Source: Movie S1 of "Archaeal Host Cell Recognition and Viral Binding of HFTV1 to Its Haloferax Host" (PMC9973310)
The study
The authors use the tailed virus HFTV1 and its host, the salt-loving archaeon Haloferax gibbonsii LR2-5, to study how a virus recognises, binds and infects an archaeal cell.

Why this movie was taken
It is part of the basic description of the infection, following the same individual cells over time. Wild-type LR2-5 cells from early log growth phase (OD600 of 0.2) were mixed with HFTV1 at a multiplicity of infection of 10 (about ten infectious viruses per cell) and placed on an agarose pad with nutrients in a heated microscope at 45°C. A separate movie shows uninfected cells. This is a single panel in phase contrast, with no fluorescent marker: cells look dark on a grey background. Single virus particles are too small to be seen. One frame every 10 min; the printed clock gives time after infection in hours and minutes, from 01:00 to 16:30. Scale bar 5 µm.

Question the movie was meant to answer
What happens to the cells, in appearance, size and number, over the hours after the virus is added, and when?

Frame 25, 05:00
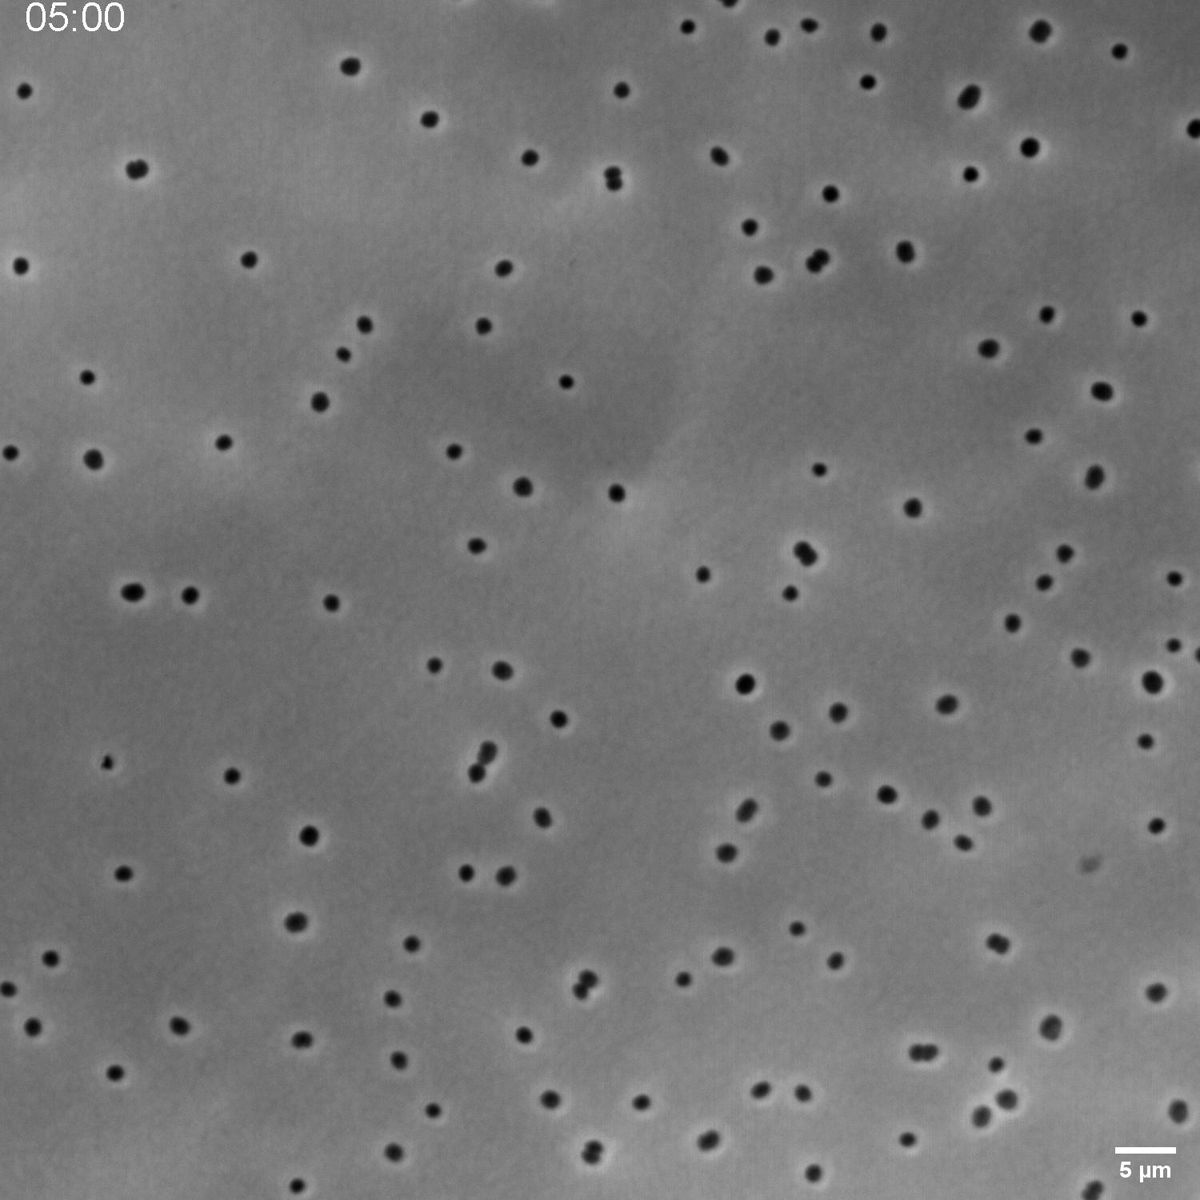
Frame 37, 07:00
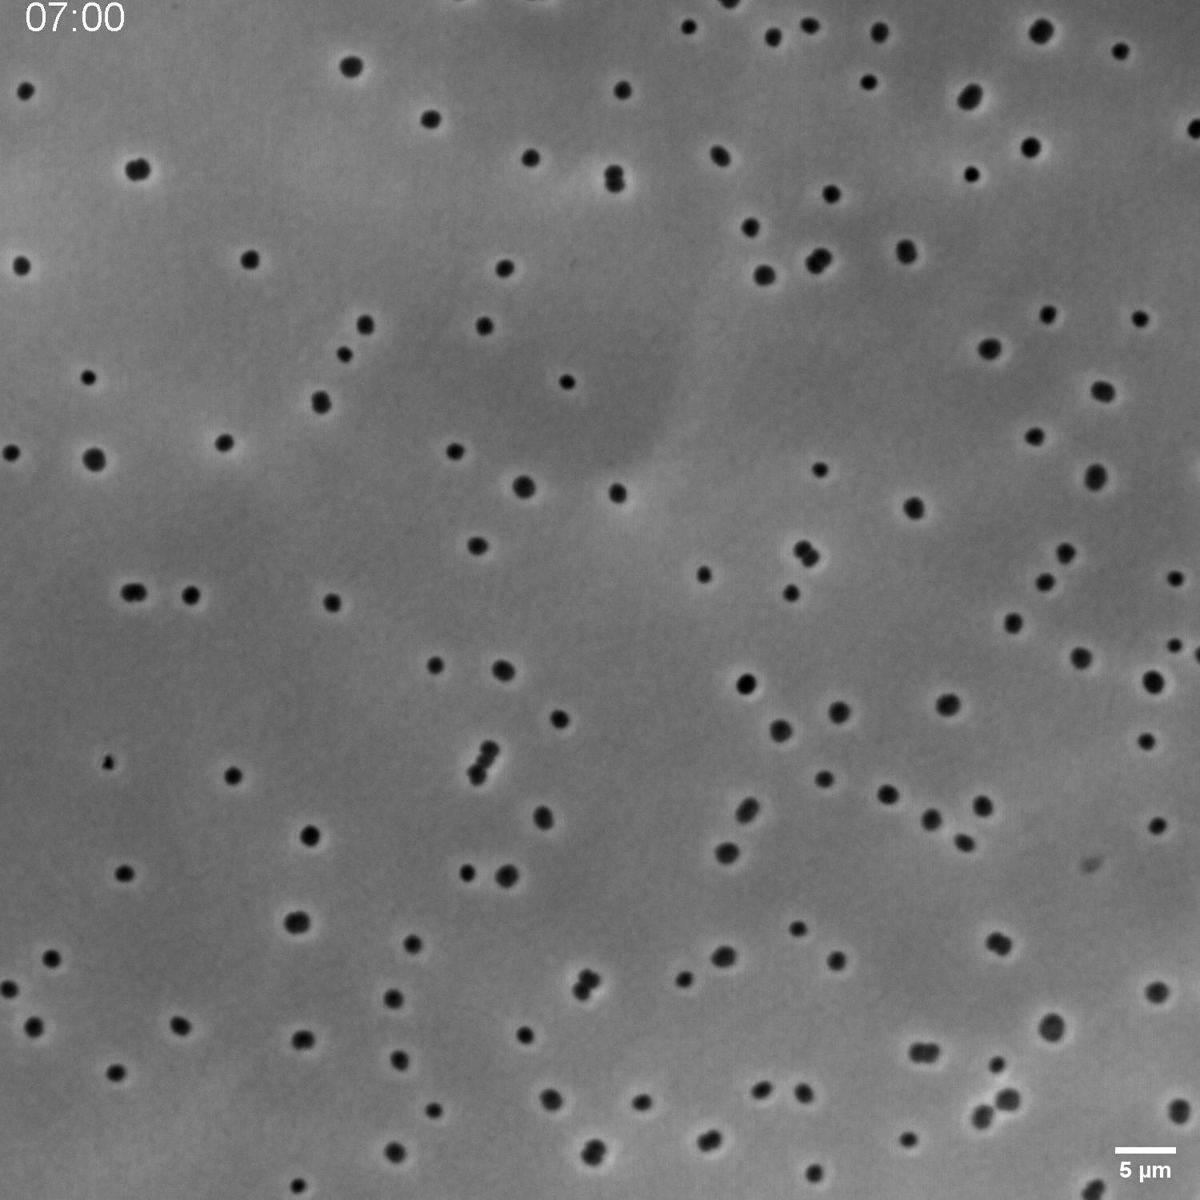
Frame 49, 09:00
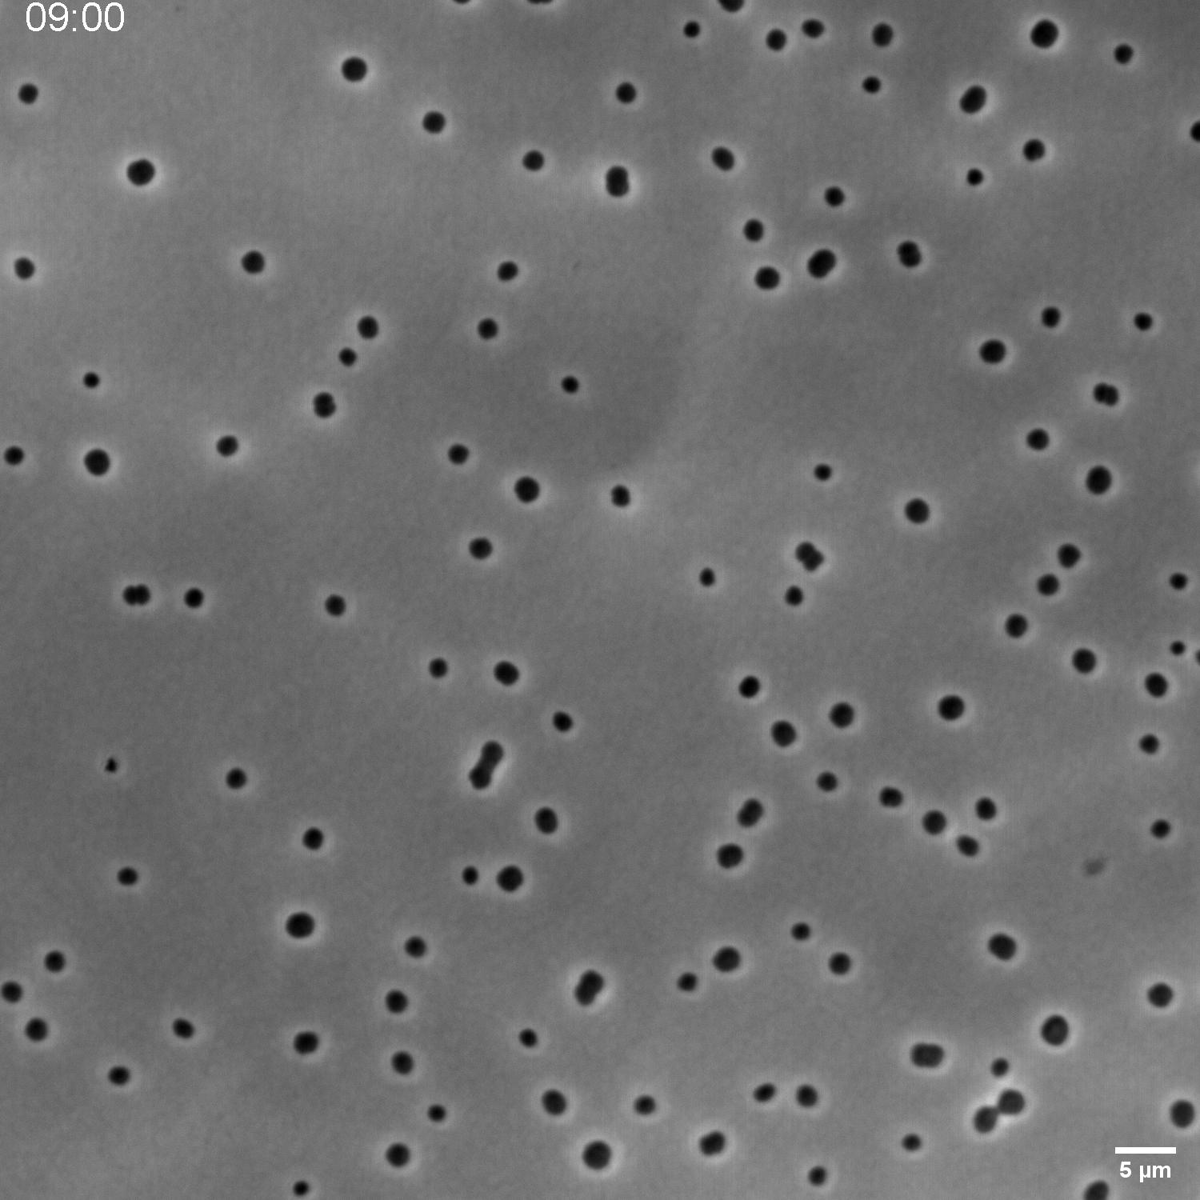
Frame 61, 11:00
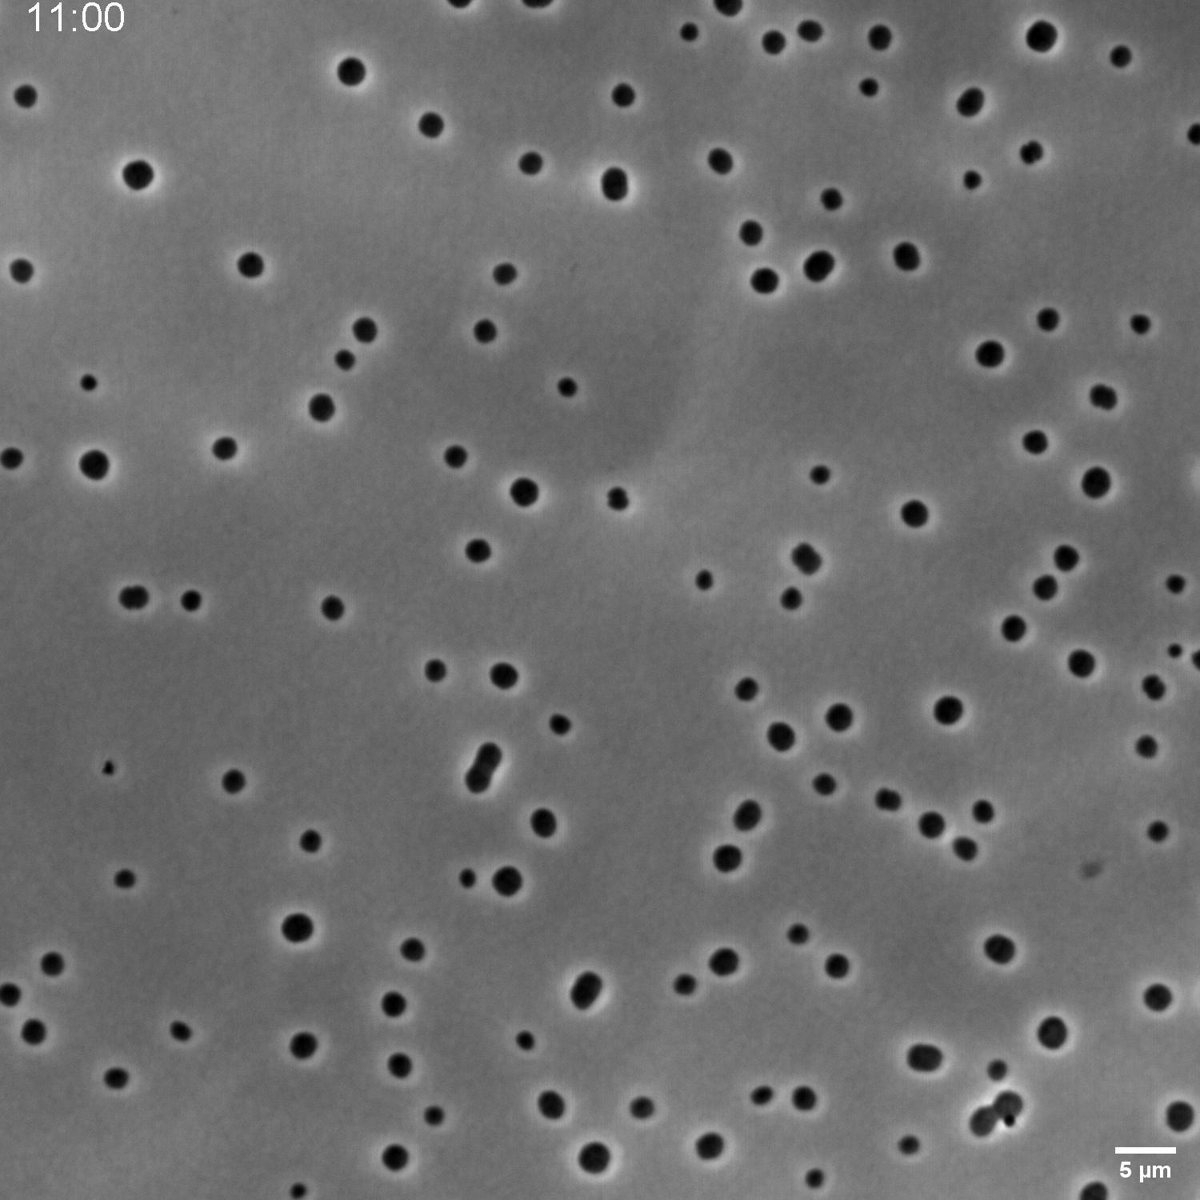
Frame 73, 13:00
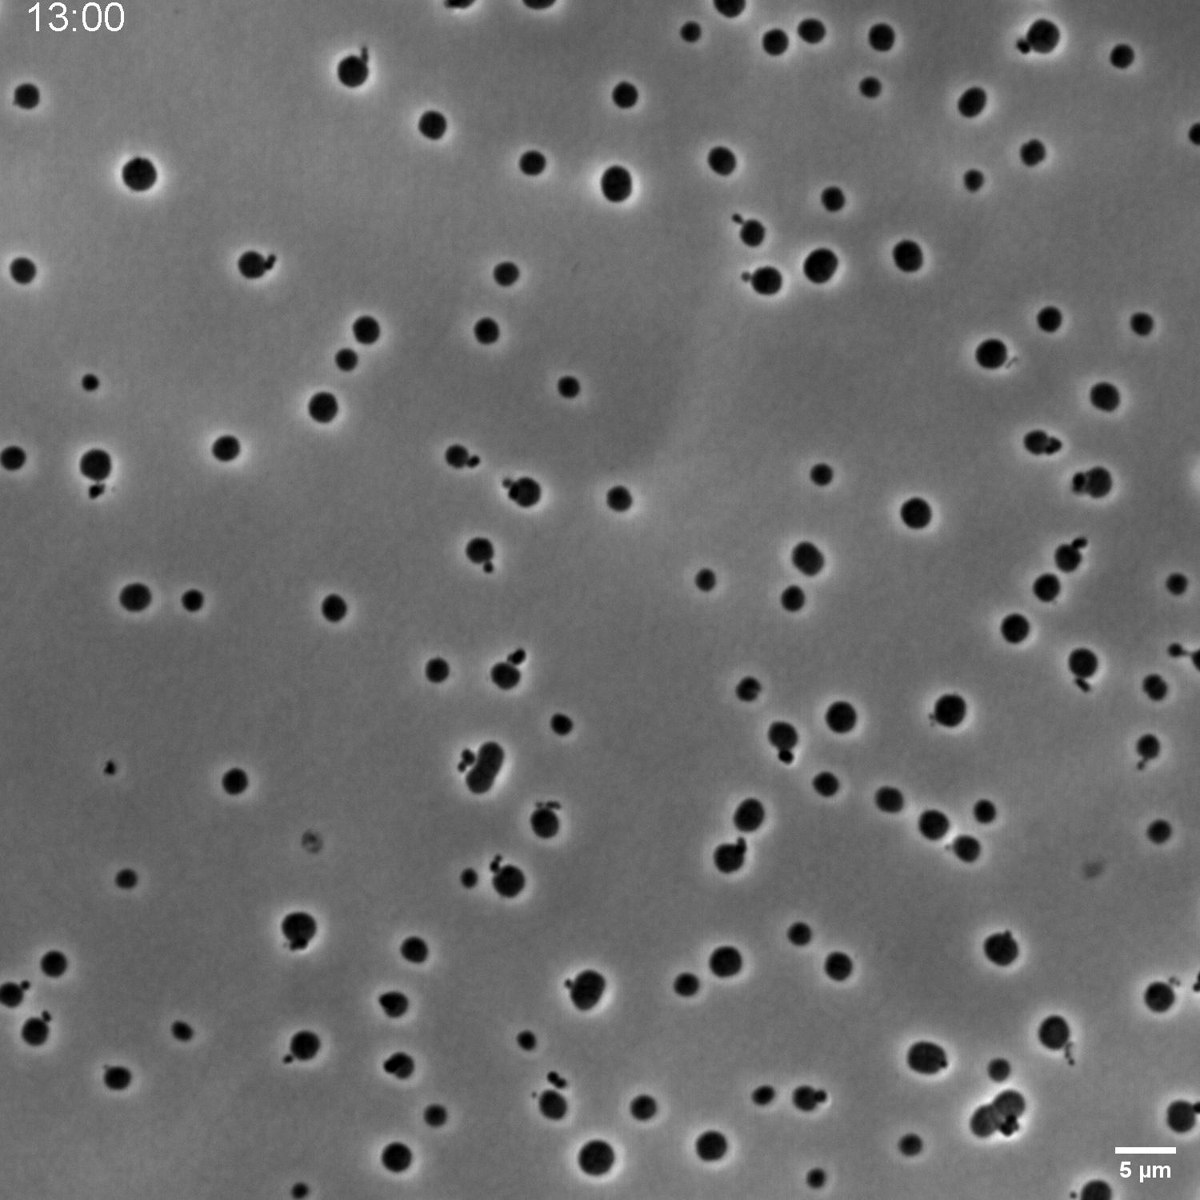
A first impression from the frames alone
Division constrictions open up again and the cells become single round bodies. Clear waists form by about 05:00 to 07:00, then fill in over tens of minutes to hours while the cell keeps enlarging. Constriction normally proceeds to separation, as isolated uninfected cells do at the same clock times. Regression implies that the lobes still shared cytoplasm and that ring maintenance or local envelope synthesis was lost after constriction had begun. A viral factor acting on FtsZ/SepF or on their supply is plausible but not shown. Failing only at a late step differs from never starting division.

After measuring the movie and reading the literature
Infected archaea start dividing, then undo it
In one film of salt-loving archaea given the virus HFTV1, 11 of 98 tracked cells had a division-like waist that filled in over hours, leaving a single-looking, larger cell; nine of these 11 had burst by the end.

The decisive test, whether the two lobes share one membrane and cytoplasm, cannot be run on these unlabelled images. What can be seen is as follows.

Of 98 tracked infected cells, 12 developed or already had a waist (ratio 0.96 or less), and 11 later lost it. Ten began as one body; cell 95 was two-lobed from the first frame. The waists were deepest at about 04:40-08:00 and filled in while the cells grew. Cell 24 went from 0.98 to 0.84 and back to 1.00. Four single-start cells had clear waists (below 0.90); six were shallow. The waisted cells were large at the start, as cells close to division would be. No separation was seen, and 9 of the 11 had burst or shed material by the last frame; cells 37 and 54 had not.

The uninfected movie shows why outline alone is not enough. Four of 18 control groups also smoothed their outer notch, because daughters flatten on each other, but all four kept a visible boundary and went on multiplying. Among the 11 infected cells, eight had no such boundary by frame 61. Three (90, 104, 118) did show more internal contrast than any of 27 never-waisted cells of similar size. Two of these are nearly circular, but a closed septum cannot be excluded. By frame 73, mottling is common in never-waisted cells too, so later frames cannot settle it. In several other cells no line was ever clear, so its later absence says little. The two movies also differ in pad and brightness.

The best reading is stalled division that re-rounds as the cell swells (about 0.7 for most of the 11). The first reader's step to lost FtsZ/SepF maintenance or a viral factor is untested; passive stretching of a stalled neck would look the same. Cell 71 is separate: two bodies join by a bridge, as described for Haloferax in PMC7838353.

The source paper reports enlargement, absence of division and lysis. Its Fig. 2B, apparently another field, shows three of eight cells going from two-lobed to single without comment. Fig. S2, Fig. S3 and Text S1 do not describe it. The nearest opened paper, PMC8187382, shows that SepF depletion blocks constriction in H. volcanii; T5 Hdi removes FtsZ rings in E. coli (PMC10714956). What remains new is visible waists reopening in virus-infected archaeal cells, with the caveat that PMC7611241 could not be opened.

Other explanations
(1) Two closed daughters pressed or rotated together: about 0.2 overall, higher for 90, 104, 118. For: control outlines also smooth (102: 0.73 to 1.00; 129: 0.73 to 0.99). Against: those keep saddles of 3-13 and multiply; 8 of 11 infected cells show 0-1 at frame 61. (2) Separate cells fusing by a bridge: likely for 71, possible for 95, unnecessary for ten single-start cells. (3) Optical hiding of a septum by a thicker, darker cell: cannot be excluded without a membrane dye; does not explain near-circular outlines. (4) Passive stretching of a stalled neck by swelling, or altered S-layer: this is a cause compatible with the best explanation and needs no viral anti-division factor. (5) Pad or heat stress: no mock-infected cells on the same pad; S2 cells divide on their own pad. (6) Shape wobble or segmentation noise: 86 of 98 tracked cells never reached <=0.96, and the 11 waists are visible in strips; weakest for the six shallow cells.

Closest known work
Nearest opened: PMC8187382 (passages): SepF depletion in Haloferax volcanii blocks constriction of FtsZ rings; no septum closure, cells enlarge. Same end state; no virus, and no formed waist reopening in the passages read. PMC10714956 (passages): phage T5 Hdi destabilises E. coli FtsZ rings before lysis; bacterium, ring loss rather than waist reversal. PMC9973310 (source): arrest and growth only. PMC12542753 (passages): HFTV1 transcriptome; no FtsZ or SepF passage returned. PMC7838353: Haloferax cell bridges over 1.5 µm, relevant to cell 71. PMC7921747: host description. PMC7611241 (H. volcanii FtsZ1/FtsZ2) could not be opened, so reversal described there is not excluded. Left as new: visible waists reopening in HFTV1-infected cells.

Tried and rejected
Outline alone as proof: rejected, since 4 control groups also smooth. Size-matched texture test: supports 8 of 11, goes against 3 of 11 at frame 61, and is uninformative at frame 73. Sliding of daughters: no matching area drop. Fig. 2B as a crop of Movie S1: 3 of 8 points, positive control 8 of 8. Control values at frames 37-45: discarded because neighbours merge and tracking slips. A check returned no output; redone as a check. Tests that cannot be run: membrane dye, cytoplasmic bleaching, tagged FtsZ/SepF, mock infection on the same pad.

